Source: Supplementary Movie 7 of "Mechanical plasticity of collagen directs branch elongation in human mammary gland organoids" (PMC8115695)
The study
The authors embed single primary human basal mammary epithelial cells in floating collagen type I gels, where they grow into multicellular organoids over about 14 days. They use live imaging and drug or antibody treatments to study how cells move and how the organoids interact mechanically with the surrounding collagen.

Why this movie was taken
To test the role of cell-cell adhesion, organoids were grown with HECD1, a function-blocking antibody against E-cadherin (1:50; Methods say added continuously from day 5 to day 14). Nuclei are labelled with sirDNA. Two panels show the same field: left, apparently bright field; right, fluorescence in greyscale, apparently the sirDNA channel. Small dots scattered through the gel are probably embedded tracer beads, but this is not stated for this movie. Frames are 10 min apart; the printed clock runs from 0 to 1040 min. Scale bar 250 µm. The culture day at the start is not stated. There is no untreated control in the movie.

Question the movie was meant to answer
How do organoid shape and the movements of cells within the organoid behave over time when E-cadherin is blocked?

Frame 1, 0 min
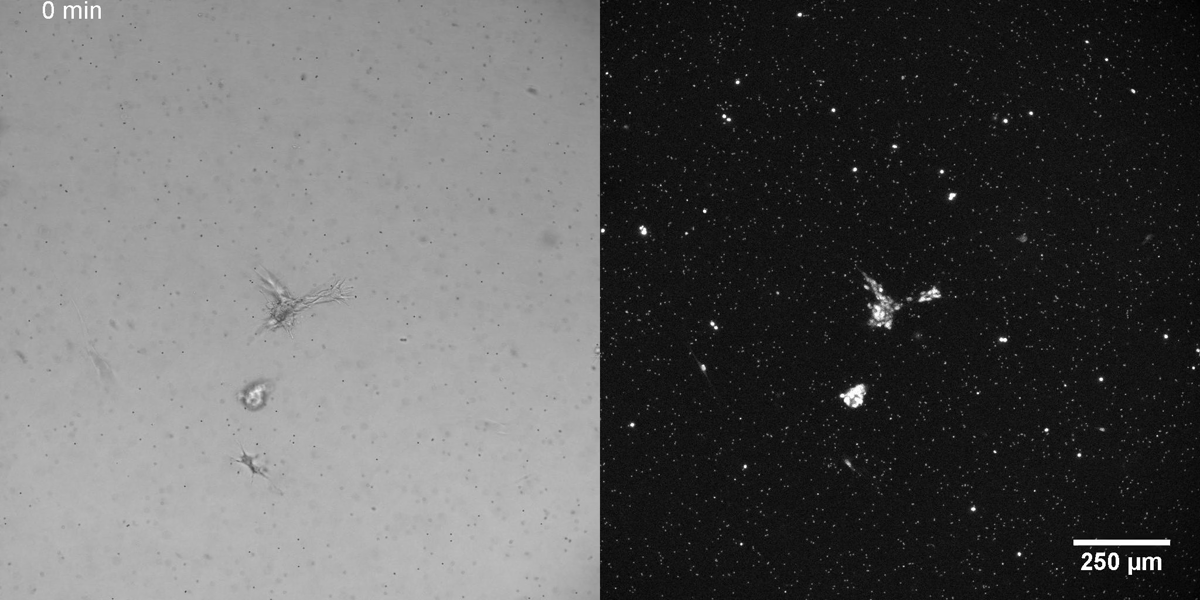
Basal mammary epithelial cells, each organoid probably founded by one of them, are growing in a floating collagen I gel. The cells grip the fibres through integrins and pull with actomyosin. E-cadherin, linked through catenins to actin, normally couples neighbours so that their forces add up and they can move as a group. In other work on mammary organoids, branches elongate as cells invade along collagen they have aligned by pulling. HECD1 blocks E-cadherin's homophilic binding, so the test is whether cells can still hold a branch together and move in concert. P-cadherin, desmosomes or the collagen itself could still hold them.

At the start, the largest organoid has a crowded core of nuclei and two arms, spanning roughly 240 µm. One arm is continuous with the core and tapers to a fine tip. The other carries a group of nuclei separated from the core by a stretch holding a single nucleus, although bright field shows thin cell processes bridging it. This fits weakened cohesion, but thinly stretched cells would look similar. A second cluster, about 65 µm across, stays compact apart from one nucleus bulging at its edge, so blocking has not dispersed every group. A small star-shaped structure and an isolated spindle cell lie farther off in the gel. One frame cannot show movement, and without a control the loose form cannot yet be assigned to the antibody.

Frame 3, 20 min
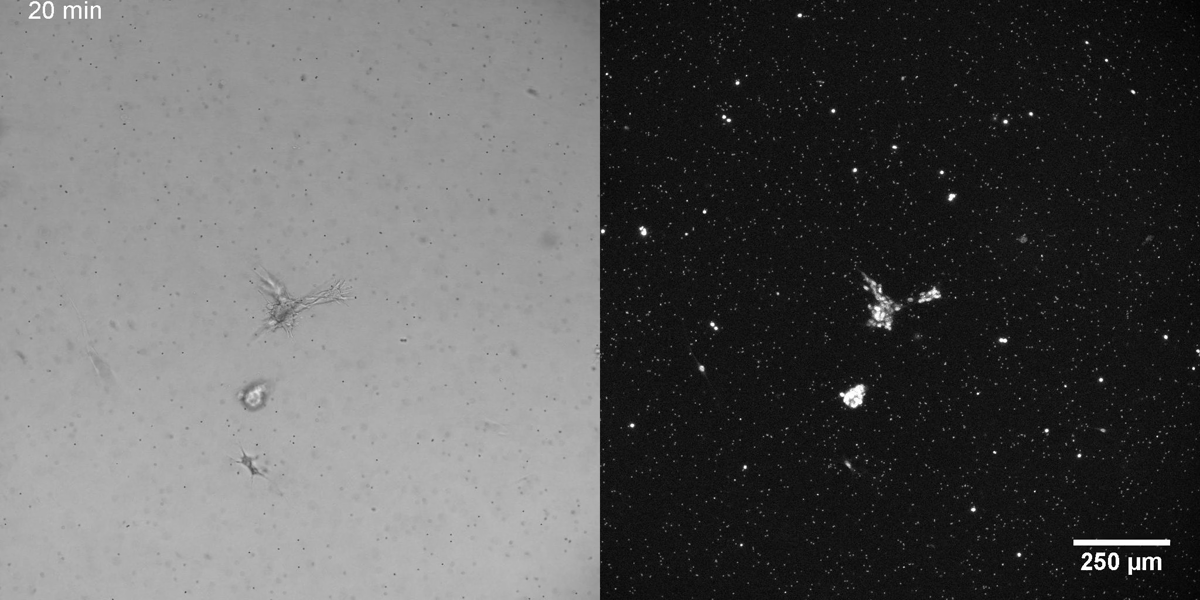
The organoid holds its form over these 20 minutes. Both arms keep their length and direction, the core stays crowded, and the compact cluster neither spreads nor sheds cells. The single nucleus in the thin stretch between the core and the outlying group shifts only 2–3 µm, toward the group, too little to separate yet from frame-to-frame variation. Any net advance of the arm tips is below about 10 µm, or roughly 0.5 µm/min. That still allows migration at tens of micrometres per hour, so the interval is too short to tell whether cells move together or independently.

The bridging cell processes persist, so the arm is not rapidly breaking away. Remaining adhesions or grip on collagen probably keep it in place. The particles around the arms show no clear inward or outward displacement, so no sudden contraction or release of the gel is evident, although steady tension would look the same.

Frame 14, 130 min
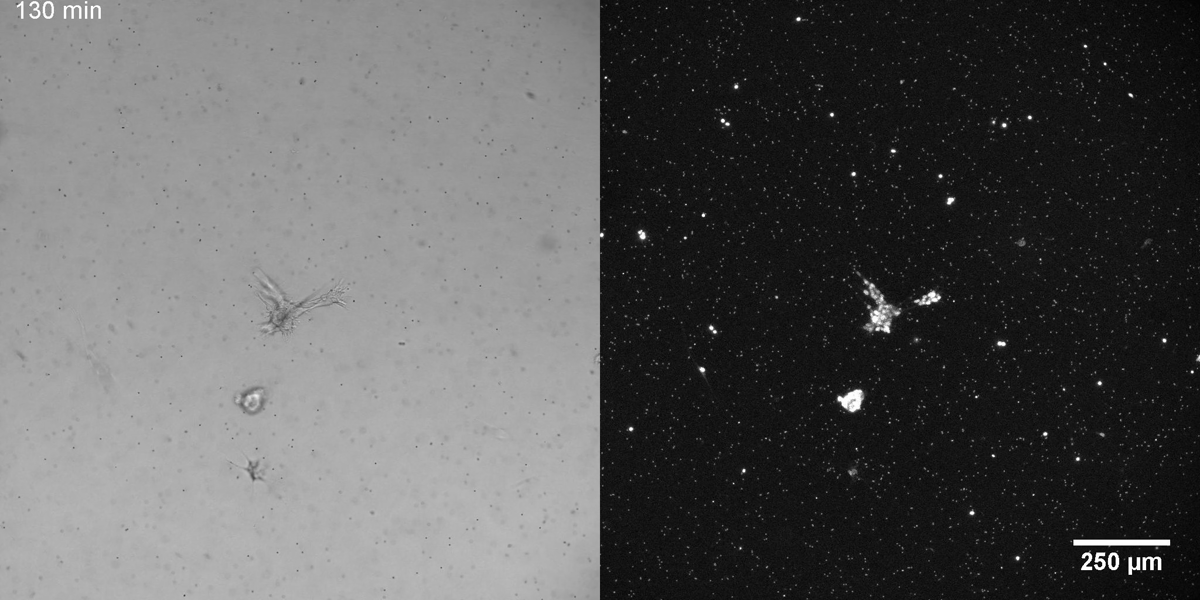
Within the organoid the cells are rearranging, while the two-armed form stays almost the same. The clearest change is in the arm with the outlying group: the lone nucleus in its thin stretch travels steadily outward, covering about 20 µm in two hours, and joins the group. The group now sits across a nucleus-free gap, still joined by fine cell processes. The gap was therefore left by one cell moving on at about 10 µm per hour, not by cells pulling apart.

In the other arm, nuclei are more loosely spaced near its base and the thin tip advances by roughly 10–15 µm. Cells are thus shifting individually and the arms have not split off. That fits weakened junctions with cells still tied by processes and collagen grip, but normal cell movement within a branch could look similar.

The compact cluster stays intact; its bulging nucleus stands slightly clear of the mass at 80–100 min and is joined to it again by 130 min. The small star-shaped structure has drawn in and shifted by about 15 µm, with its nucleus dimmer, perhaps by leaving focus. The whole field drifts, but relative to distant gel the particles around the organoid have moved toward it by about 0.6 µm, a first sign that it pulls the collagen in.

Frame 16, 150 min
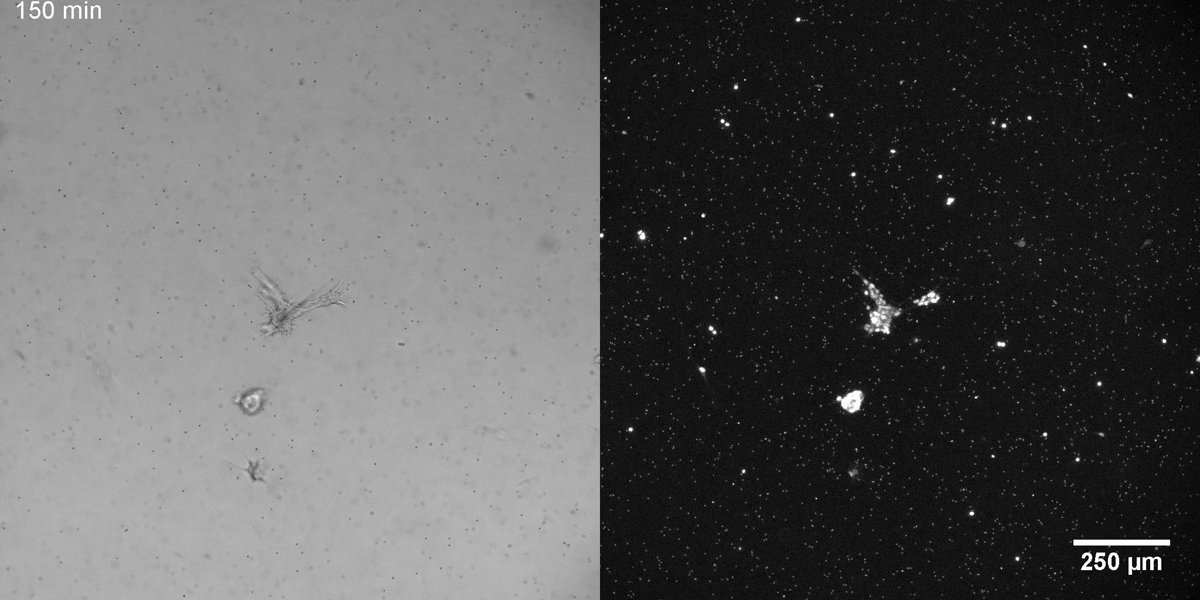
The organoid keeps its two-armed form while individual cells continue to make small shifts. The outlying group stays in place across its nucleus-free gap, still bridged by fine processes; one of these runs as a straight line beside the bridge and on past the group. The earlier clearing of that stretch has therefore led to neither detachment nor recoil over these 20 minutes, so remaining contacts or grip on collagen probably still bear the load.

Beside the base of the continuous arm, a small nucleus that has been at the core's edge from the start looks rounder and brighter. It lies at the foot of a thin process running parallel to the arm, so it is probably a cell on a separate strand. Its brightening could be a change of shape or focus, or chromatin condensing; one time point cannot separate these. The arm tip shows no clear advance.

In the compact cluster, the nucleus bulging from the edge again looks more distinct from the main mass, though still next to it. That could be a cell loosening its contacts, as weakened E-cadherin would allow, but it has not left, and rotation or a focus change could look similar. The surrounding particles show no further displacement, so no sudden pull or release is evident.

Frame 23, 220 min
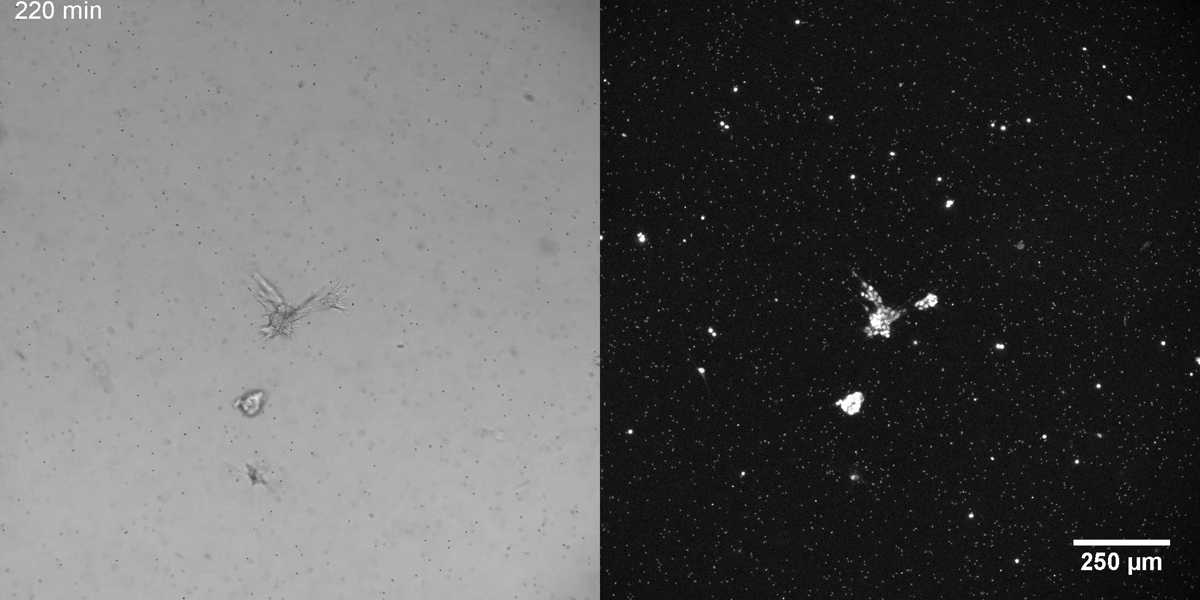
The cells keep rearranging within anchored structures rather than dispersing. The outlying group gathers into a rounder, more compact knot while its far end stays put, so its cells appear to be pulling together in place. Remaining adhesions could do this despite HECD1. The process bridging it to the core persists, and faint nuclear signal on the core's spur now reaches slightly into the gap, perhaps a cell starting along the bridge. Beside the bridge, bright field shows a thick, straight process beginning to push out of the core.

In the continuous arm, nuclei become more loosely spaced while the tip barely moves, which fits cells shifting individually. The bright flank nucleus shows no clear division or fragmentation.

In the compact cluster, the protruding nucleus again merges with the mass, so its apparent separation at 150 min was not the start of an escape; the cell may have been drawn back, or the cluster may have turned. The star-shaped structure becomes more spindle-like, with a sharper nucleus, so it probably contains a live, reshaping cell. Apart from the shared drift, particles around the organoid have now converged on it by about 1 µm, most ahead of the arm with the group, so cells are slowly drawing the collagen in.

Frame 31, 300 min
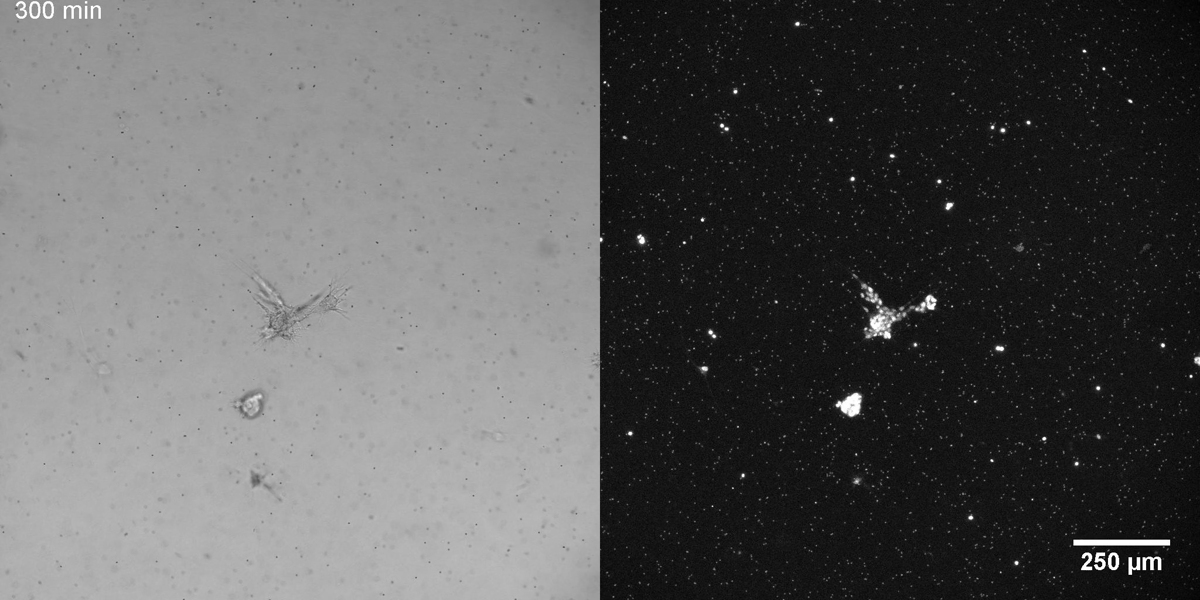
Cells repopulate the bridge, so the nucleus-free gap was a temporary vacancy in a living arm rather than the start of a break. By about 250 min nuclei are entering the roughly 30 µm gap, and by 270 min a loose chain joins core and outlying group. Some come from the core's spur, where signal advances outward. Others come from the group, whose inner nuclei spread back toward the core, so its compaction at 220 min did not last. Closing the gap this fast implies movement of roughly 20–40 µm per hour. A further nucleus appears just beside the bridge, at the foot of the straight process that now reaches past the group.

The far nuclei now form a ring around a dim centre, perhaps just a rearrangement; nuclei alone cannot show a lumen. The arms barely change length, so cells are moving along an existing track, probably guided by the bridging processes and aligned collagen. Meeting from both ends could reflect poor coordination under HECD1, but cells in untreated organoids of this kind also reverse direction along branches, as groups (PMC10903482), so reversal alone says little. The compact cluster stays cohesive and sheds no cells. Particles around the organoid continue to creep inward.

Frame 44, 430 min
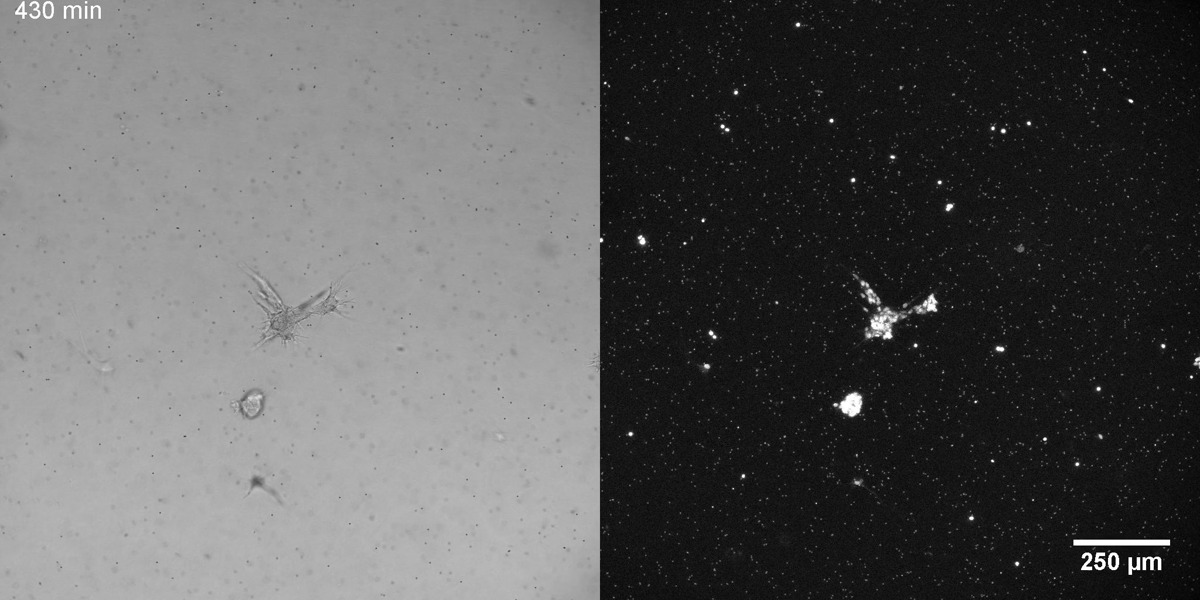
Cells keep circulating through the organoid, and the repopulated bridge holds: a chain of nuclei still joins the core to the outlying group. The nucleus beside the chain lies on its own track, the straight process that runs parallel to the bridge and past the group. After hesitating near the core until about 380 min, it begins to move outward. The group's ring closes into a filled, angular knot by about 390 min, so it was more likely a passing arrangement than a stable lumen. In the continuous arm, nuclei spread into a narrower file reaching closer to the tip, while the tip itself barely advances. The core also extends a fine process into the gel on the side away from the arms, likely a cell probing the matrix. Particles around the organoid have now moved about 2 µm inward since the start, so its cells pull on the collagen while they rearrange.

In the compact cluster, the mass rounds up while its protruding nucleus shifts outward by roughly 10 µm, first along a thin stalk and by 410 min with a clear gap. This separation is more sustained than the one at 150 min and fits weakened cohesion, but a small process still seems to tether the cell, so it has not clearly escaped. Without a control, HECD1 cannot be credited.

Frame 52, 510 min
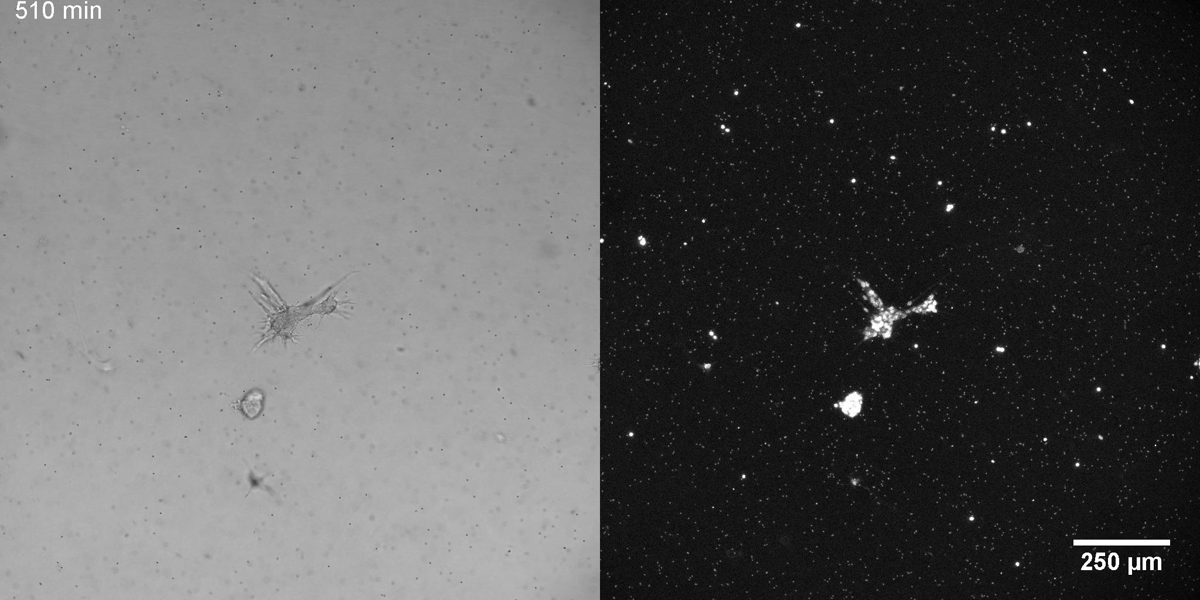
Cells go on moving along the organoid's tracks while it extends new protrusions into the collagen. In the continuous arm, nuclei advance close to the tip, most by about 470 min, while the fine process ahead of them shortens by roughly 15 µm. Cell bodies and leading process thus draw together, partly because the process withdraws.

The long straight process beside the bridge is now sharp in bright field and reaches about 20 µm farther than at 300 min. It runs from the core past the outlying group, so it belongs to a cell on this second track. That cell's nucleus follows at roughly 10 µm per hour. The group itself bears several short, fine processes. On the opposite side, nuclei have drawn into a small spur at the base of the core's probing process. The bridge remains occupied.

In the compact cluster, the separated nucleus goes no further: the mass bulges toward it and the gap narrows, weakening the case for escape. The spindle-like cell partly withdraws its tail. Particles around the organoid are still displaced inward by a little over 2 µm, so its tension on the gel is maintained. HECD1's contribution remains unresolved.

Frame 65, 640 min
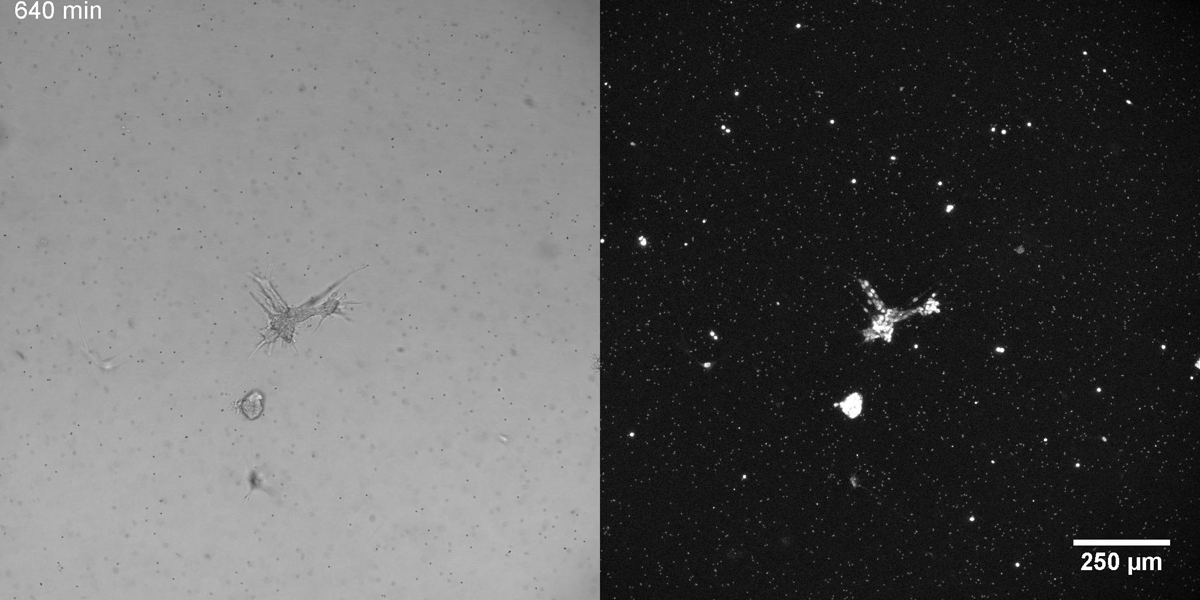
Cells keep changing places within the fixed arms, and cohesion in the outlying group loosens again. Its knot opens into separately visible nuclei, most clearly by about 580 min, and one steps about 10 µm off the group's edge onto a short process of its own. This cell is separate from the long track, whose nucleus moves another 15–20 µm outward in this interval, keeping about 10 µm per hour.

On the bridge, nuclei become drawn out along the arm and hard to tell apart, but nuclear signal remains about as strong as at 510 min. Its cells have therefore probably stretched along the tract rather than left it, and no gap reopens.

At the core's base, the spur broadens and several short processes fan into the collagen, suggesting matrix probing in several directions. The group also begins to extend a straight, fine process into the gel. The continuous arm's tip still does not advance. The compact cluster keeps its neighbouring nucleus close, with no escape. Particles around the organoid have been drawn in by about 3 µm since the start, a slow pull spread over a wide area rather than a local tug. HECD1's role stays unproven.

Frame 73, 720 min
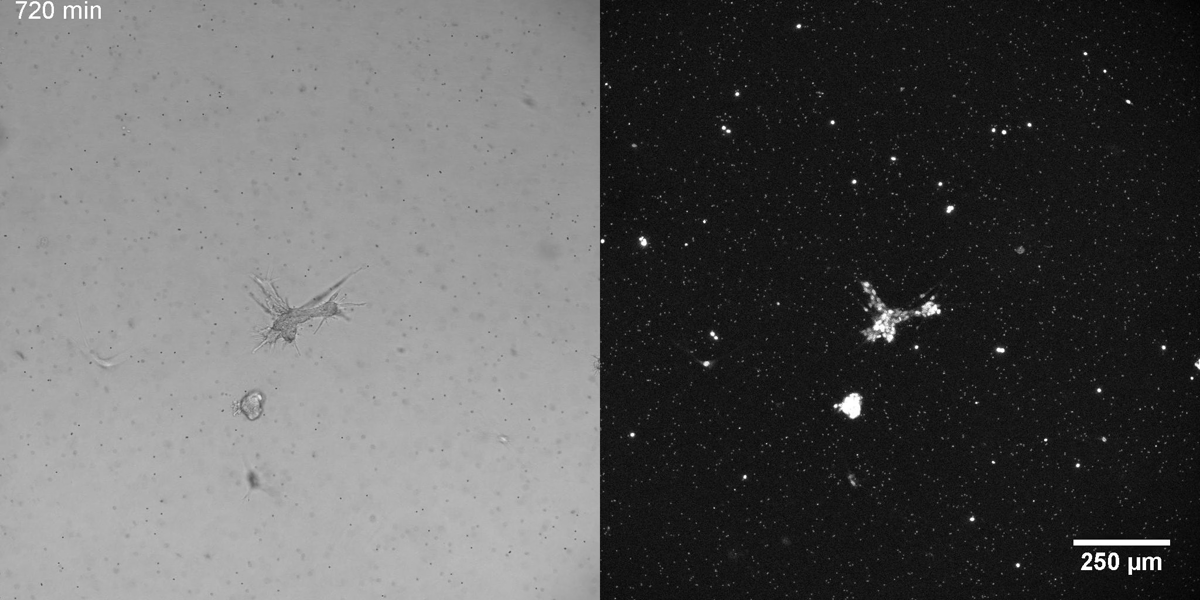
Cells separate again along the bridge while a neighbouring cell migrates out beside it. Distinct nuclei once more form a chain from core to outlying group, so the drawn-out cells of 640 min have rounded up or been joined by others, and the tract continues to carry cells. The group's nuclei draw closer together, again without pulling the arm shorter.

On the long track, the process tip holds its position after its earlier advance, but the process thickens as its nucleus moves almost 20 µm farther out. The cell body is catching up with a leading process that has stopped, probably guided by aligned fibres. The nucleus that left the group stays on its own short process and does not follow. The group's other fine process lengthens to roughly 60 µm into the gel.

In the continuous arm, the fine process ahead of the nuclei withdraws by about 15 µm. The compact cluster still holds its neighbouring nucleus close. Particles around the organoid continue to creep inward, now by about 3 µm or slightly more, so it keeps loading the collagen. HECD1's contribution stays untested without a control.

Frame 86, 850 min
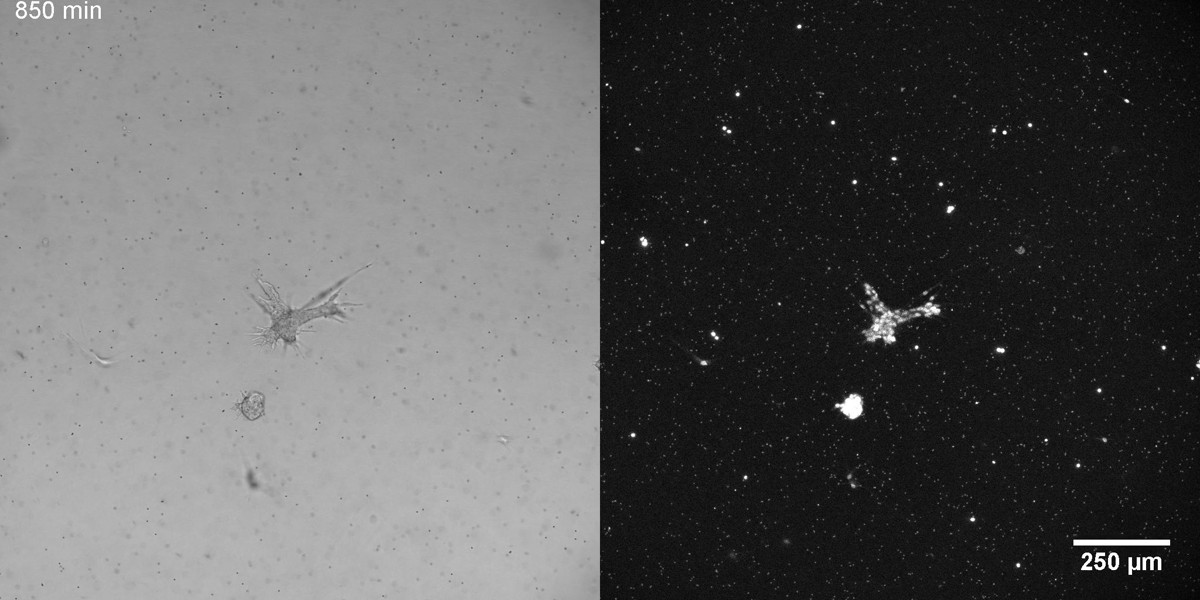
Cells fill the bridge more densely as the outlying group loosens back into it. Nuclei slide from the group toward the core between about 720 and 850 min, so the bridge becomes a nearly continuous file and the group stretches from a knot into a shape aligned with the arm. On the long track, the process tip resumes its advance by 20–30 µm, while the nucleus pauses from about 740 to 800 min and then creeps on, about 10 µm in all. Protrusion now leads the cell body, probably along collagen. The nucleus on the group's short process stays where it was.

The continuous arm pulls back slightly further, tip and leading nuclei together. Beside it, the cell on the thin parallel strand, present since early in the movie, remains in place with an elongated nucleus.

The isolated spindle cell polarises: it keeps a long process on one side and loses most of the opposite one, while its body moves less than 10 µm.

The compact cluster rounds up, and its protruding nucleus is joined to it by a neck, further weakening the case for escape. The star-shaped structure's nuclear signal lies in two spots; division, fragmentation, focus or two overlapping cells could explain this. Particles around the organoid have been drawn in by about 4 µm since the start.

